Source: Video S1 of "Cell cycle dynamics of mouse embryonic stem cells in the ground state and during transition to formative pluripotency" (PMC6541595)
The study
The authors film mouse embryonic stem cells carrying cell cycle reporters, either kept in the naive ground state (2i + LIF medium) or released from it in Diff medium (N2B27 without 2i and LIF), and track single cells and their lineages.

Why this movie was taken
It shows a representative colony in Diff medium and how nuclei are outlined and followed. The W4 Fucci-H2B cells express H2B-mCerulean (all nuclei), hCdt1-mCherry (G1) and hGeminin-mVenus (S/G2/M). The display colour of each channel is not stated. Live imaging was by spinning disc confocal, 20X, every 15 min for 45 h; maximum projections of 10 planes were used for analysis. After a title card, three versions follow in sequence: original video, with segmentation outlines, and with segmentation plus nuclear and division tracking. Outlines and track marks are software overlays. A clock in hours is printed; no scale is given.

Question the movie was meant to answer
How do the cells of one colony divide, move and pass through cell cycle phases in Diff medium, and can each nucleus be followed?

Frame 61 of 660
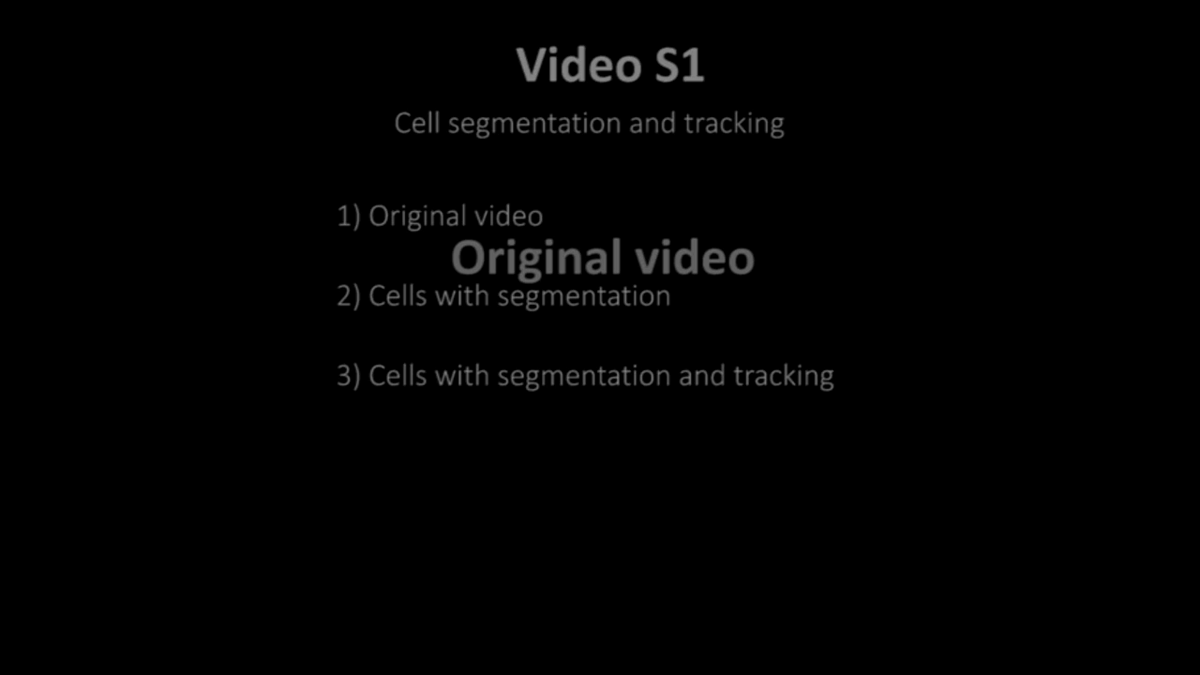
The system is a small colony of mouse embryonic stem cells leaving naive pluripotency. In 2i + LIF, MEK and GSK3 inhibition together with LIF-STAT3 signalling hold these cells in the ground state; in Diff medium those supports are gone, and from other work the cells are expected to dismantle the naive network over roughly a day or two and move toward formative pluripotency.

Three nuclear reporters follow each cell as it cycles. H2B-mCerulean is built into chromatin, so it marks every nucleus and should show chromosomes condensing and separating. hCdt1-mCherry accumulates in G1 and is degraded once S phase begins, while hGeminin-mVenus builds up through S/G2/M until APC/C destroys it around mitotic exit. In other work G1 is extremely short in serum-grown mouse ES cells but longer in 2i, where ERK signalling is blocked (PMC7013234), so the hCdt1 window may shorten as these cells leave 2i. Filming every 15 minutes for 45 h should span several divisions, allowing sisters and later generations to be compared, provided that nuclei crowding together in a projected colony can still be told apart.

The colony's present state cannot be read yet: the title card is fading into the "Original video" heading and no nucleus is visible, so starting cell number and cell cycle phases remain unknown.

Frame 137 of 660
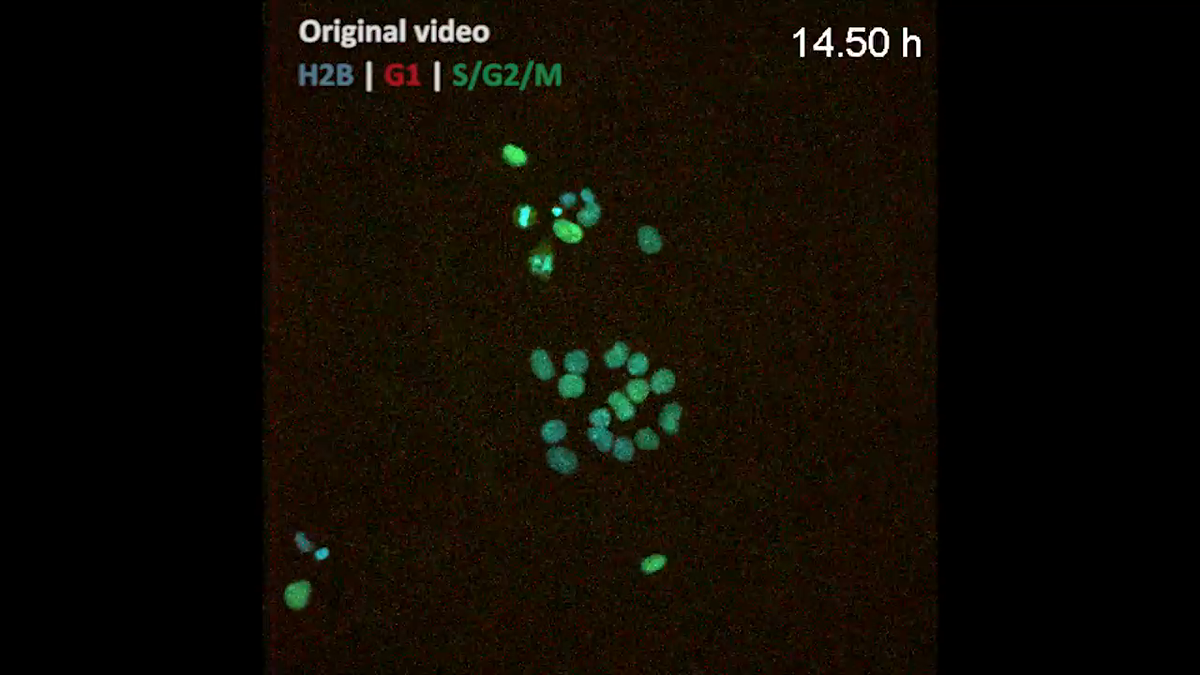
The main cluster has gone through a loosely shared wave of mitosis and re-entered S phase, growing from about ten nuclei to about sixteen. At 1.5-5 h most of its nuclei hold strong hGeminin. By 8.5 h paired, compact H2B masses without hGeminin mark fresh divisions, consistent with APC/C destroying hGeminin at mitotic exit. A few nuclei show hCdt1 then; by 14.5 h it has faded and hGeminin has risen again, so G1 appears brief here.

Cells also move between groups. One cell divides just outside the cluster at 4-4.5 h; one daughter rejoins its edge and the other wanders away alone. Another cell leaves the cluster's top, rounds up against a cell above at 5 h and divides there, and by 6 h these cells and a nearby trio have lined up as one upper group. Its daughters are the brightest hCdt1 cells at 7.5-9.5 h, but one condenses at about 12.5 h into a compact H2B body that persists, so it is probably dying. The upper group keeps its own schedule: at 14.5 h one cell has a metaphase-like plate, with hGeminin spread around it because the nuclear envelope has broken down.

An isolated cell on the left stays rounded, with condensed H2B, from 11 to 13 h, an unusually long mitosis, then divides into one spreading daughter and one that stays compact.

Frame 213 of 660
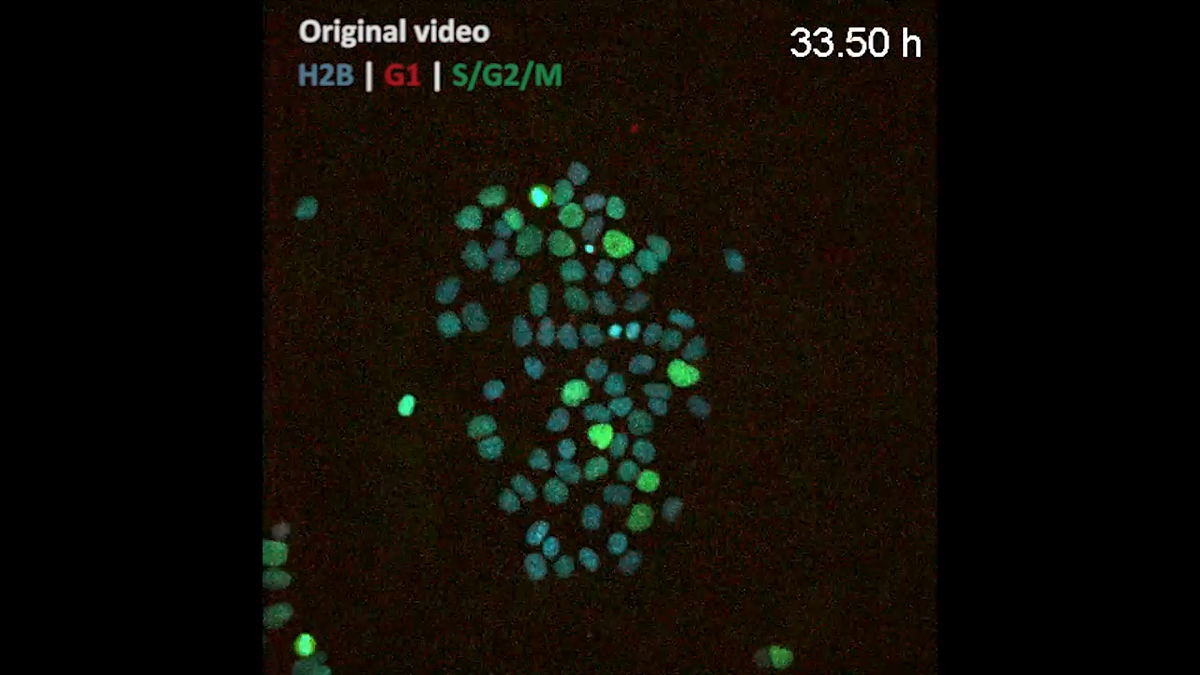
The colony completes two further rounds of division and merges with the cluster above it into one sheet-like group of about eighty nuclei. Its original main cluster cycles in loose waves: most nuclei hold strong hGeminin at 17.5 h, newborn pairs low in hGeminin appear around 20.5 h, hGeminin is high again by 27.5 h, and mitoses return around 30.5 h. The share of hGeminin-rich nuclei falls through one half near 7, 19 and 31 h, which suggests cycles of about 12 h. At 33.5 h most cells hold low to moderate hGeminin, so they are probably in G1 or early S. hCdt1 is clear in about a quarter of the group's nuclei at 21 h but in almost none of about eighty at 33 h, so G1 may be shorter after the later wave.

The merger involves movement as well as division, as nuclei spread into the gap by 24 h. Cell-cell adhesion is evidently loose enough for this, and flattening on leaving the ground state may contribute. A lone hGeminin-rich cell divides at 27.5-28.5 h into two well-separated, probably motile daughters.

The compact left-hand daughter born at 13.5 h is alive: it shows hCdt1 at 16.5-20 h, gains hGeminin from about 21 h, sits still until about 30 h, then moves to the sheet's flank by 33 h. The H2B-bright body in the upper group stays compact throughout, so that one is probably dead.

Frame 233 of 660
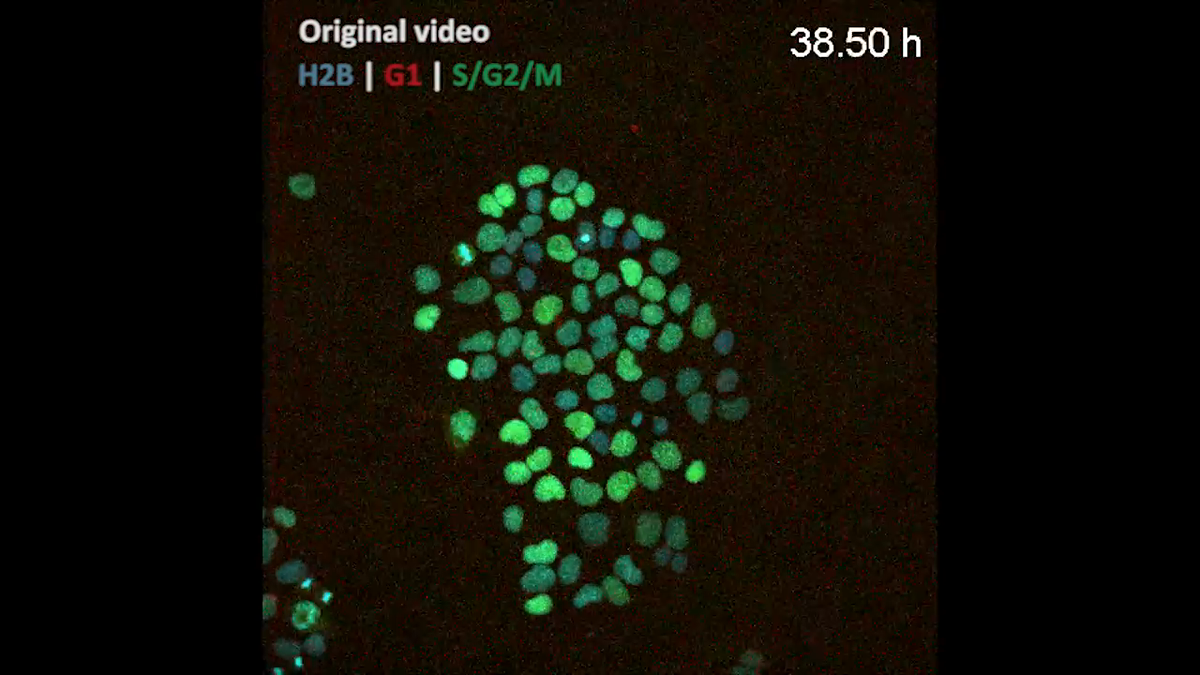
Most of the merged sheet advances together into S and G2: nuclei that held low to moderate hGeminin at 33.5 h mostly hold it strongly and look larger by 38.5 h, as expected from genome duplication while APC/C is off. hCdt1 stays weak, lingering faintly in a few upper nuclei.

A minority of late cells finish the previous wave. One forms a metaphase plate at 36 h, with hGeminin spread around it, and two small nuclei low in hGeminin replace it by 36.5 h. Another is full of hGeminin at 35.5 h but shows separated chromatids without it half an hour later. Destruction is thus far faster than the hours-long accumulation, fitting APC/C-driven degradation. The neighbouring group enters its own mitotic burst at 38.5 h.

Neither compact body divides, but they differ. The hGeminin-rich one that migrated to the sheet's flank keeps its hGeminin for five hours and has held it since about 21 h, so it is a living cell in an unusually long S/G2. The H2B-bright body in the upper part lacks hGeminin and never decondenses, as expected of dead chromatin; from about 37.5 h it overlaps a nucleus low in hGeminin. Meanwhile the sheet's waist fills in, mostly by cell rearrangement and nuclear growth.

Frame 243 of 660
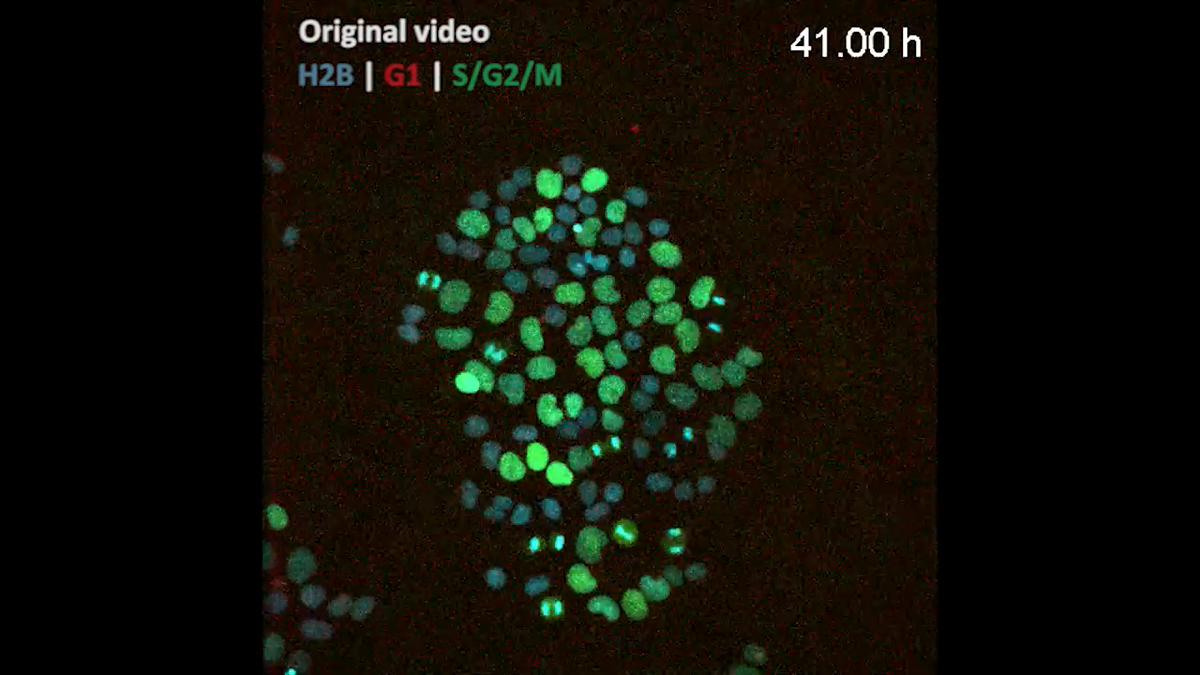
The sheet's next mitotic wave is under way, about 10 h after the one near 31 h and so a little sooner than the roughly 12 h that separated the earlier waves. It starts with scattered metaphase plates at 39-39.5 h, and by 41 h the upper and lower parts are full of small nuclei low in hGeminin, while much of the middle still holds it. Related cells probably share their timing, although position could also matter.

The divisions at 41 h suggest an order for hGeminin loss. Sister chromatid sets still close together sit in cells that retain it, whereas several wider pairs have lost most of it. Clearance therefore appears to continue through anaphase, as APC/C acts. hCdt1 is at most faint in newborn nuclei, so these cells have probably not yet accumulated it.

The lone cell left of the sheet reaches metaphase at 39.5 h and is replaced by two well-separated nuclei at 40.5 h, supporting motile daughters. The migrant at the sheet's edge remains round, hGeminin-rich and undivided, about 20 h after it first gained hGeminin, so its S/G2 delay continues.

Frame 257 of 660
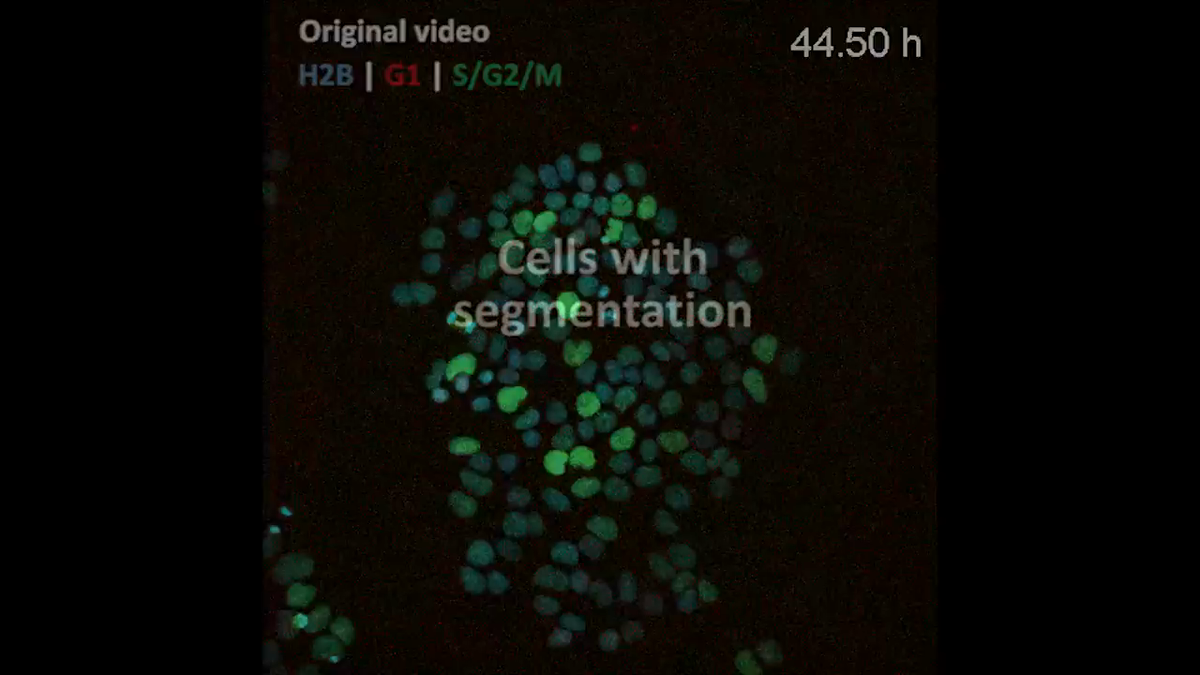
The mitotic wave now sweeps through the sheet's middle. Cells there that held strong hGeminin at 41 h form scattered metaphase plates from 41.5 h onward, and by 44 h small low-hGeminin nuclei have replaced most of them, leaving a minority of late, bright cells. The staggered timing probably reflects small differences in cycle length accumulated over generations.

The upper and lower cells that divided around 41 h already show larger nuclei and low to moderate hGeminin by 43.5-44 h; the dimming at 44.5 h is the fade to the next title. hCdt1 is clear in only about ten of the sheet's nuclei at 42 h, at the top and lower right, so many cells probably left G1 within about 3 h and G1 appears to stay short late in Diff medium, though not equally in all.

The migrant at the sheet's edge ends its long S/G2: it forms a metaphase-like plate at 42.5 h, and small, compact H2B nuclei low in hGeminin lie there by 43.5 h. From its birth at 13.5 h this cycle took about 29 h, more than twice that of most cells here. The health of its daughters is unclear.

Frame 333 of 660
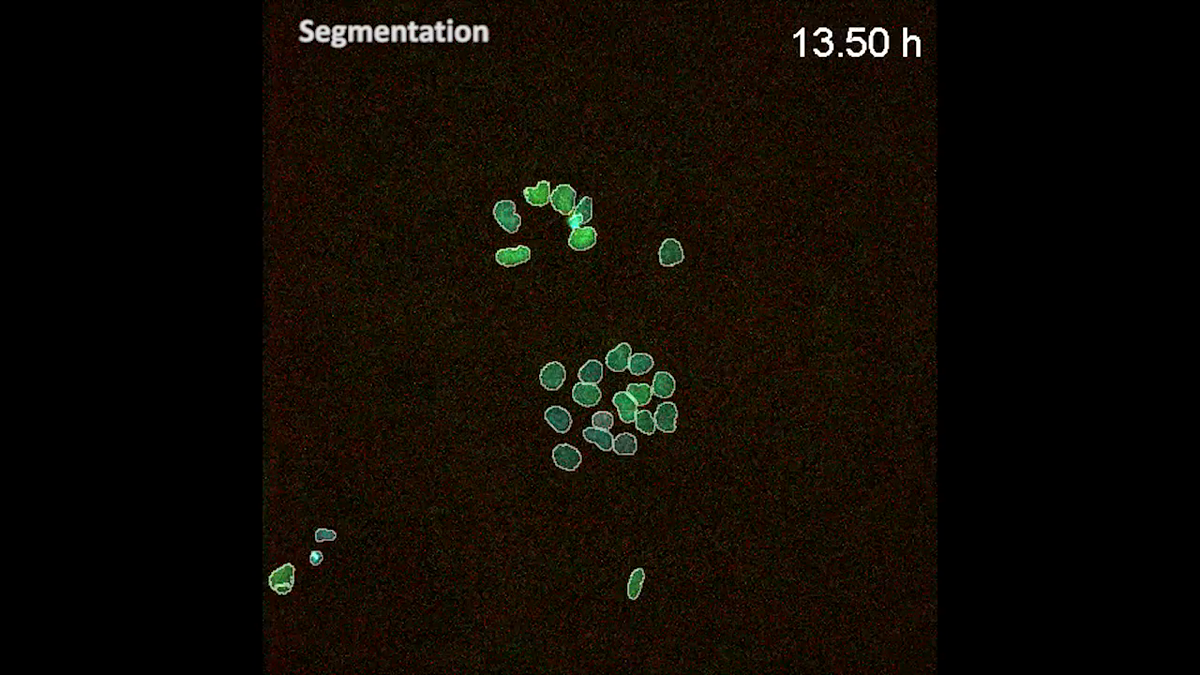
The clock has restarted, so these are the first 13.5 h of the same cells with segmentation outlines, not new biology after 44.5 h. The outlines sharpen the first division wave. At 7.5 h four large hGeminin-rich nuclei remain in the main cluster among about eight small ones low in it. By 10.5 h all four are gone and about fifteen nuclei are present, roughly what four more divisions would give. Two compact, H2B-bright masses there are probably sister chromatids of a late divider, since small nuclei low in hGeminin lie nearby at 13.5 h while most others have entered S phase.

The isolated emigrant below gives the cleanest phase reading. Born at about 4.5 h, it gains hCdt1 from 5.5 h, peaks near 7 h and has lost it by 8.5 h; hGeminin appears by 10 h and is strong by 13.5 h. Its G1 thus lasts about 4 h.

The H2B-bright body in the upper group arises from a nucleus that collapses between 12 and 12.5 h, hours after birth and soon after losing hCdt1, while its sister beside it keeps a normal nucleus. That fits death of one cell in early S phase better than a failed division. Nuclei are still sparse enough to outline individually, but dense crowding has yet to test this.

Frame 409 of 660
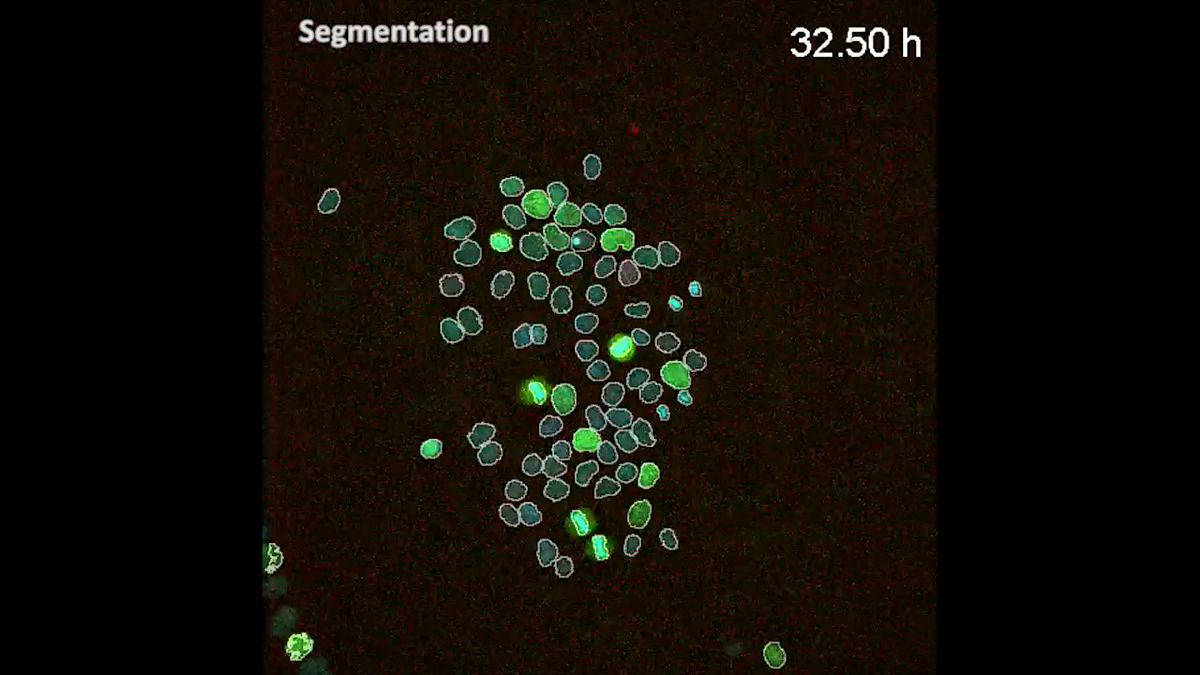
This is the same growth seen again with outlines, and it sharpens the second and third division waves. All main-cluster nuclei hold hGeminin at 16.5 h. By 19.5 h about half have divided, with one metaphase plate and one freshly separated chromatid pair, and a single late plate remains at 23 h. hGeminin then refills the sheet by 26.5 h. Scattered mitoses start by 29.5 h, and at 32.5 h small nuclei low in hGeminin dominate, among four plate-like figures. Each wave thus spreads over several hours, fitting cycles of about 10-12 h.

The upper group divides earlier, and several of its small nuclei show hCdt1 at 16.5 h; by 21 h about ten nuclei across both groups do, so G1 is short but detectable.

The hGeminin-positive edge cell arrives by migration. The compact cell on the left shows hCdt1 until about 20 h, gains hGeminin from about 21 h and stays put until about 30 h, then can be followed in half-hour steps as it moves toward the sheet, reaching its flank by 32.5 h. It is thus more than 11 h into S/G2 and still motile.

Crowded nuclei remain separately outlined, but dim corner nuclei are missed.

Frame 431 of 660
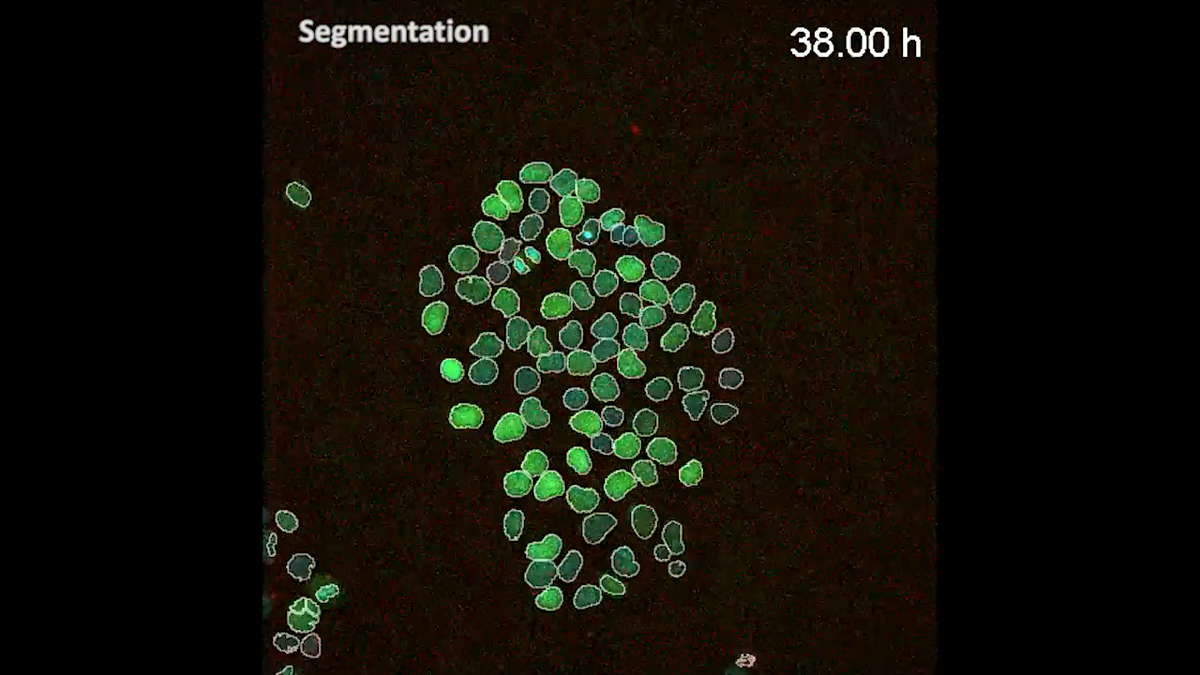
Outlined again, the sheet finishes its third mitotic wave and moves largely as one into S/G2. The four plates of 32.5 h are gone by 33.5 h, and most small nuclei low in hGeminin enlarge and fill with it by 38 h. Late cells trail one by one: a middle cell shows separated chromatids at 34.5 h, and an upper and a lower cell reach metaphase at 37 h and are replaced by small paired nuclei by 38 h.

G1 length appears uneven. Two neighbouring upper nuclei, probably sisters, stay low in hGeminin from about 34.5 to 38 h and carry modest hCdt1 by 36-37.5 h, so they are in a longer G1 while most cells move on. Outside the sheet, a low-hGeminin pair in the lower-left group becomes hCdt1-positive by 36.5-37 h, and the cell near the lower edge does so after its apparent mitosis near 34.5 h. hCdt1 thus probably takes 2-3 h to become visible, so cells with a shorter G1 would never brighten. These late positive cells also show that the scarcity of hCdt1 in the sheet is not simply bleaching of the reporter.

Corner nuclei are now mostly outlined, though raggedly.

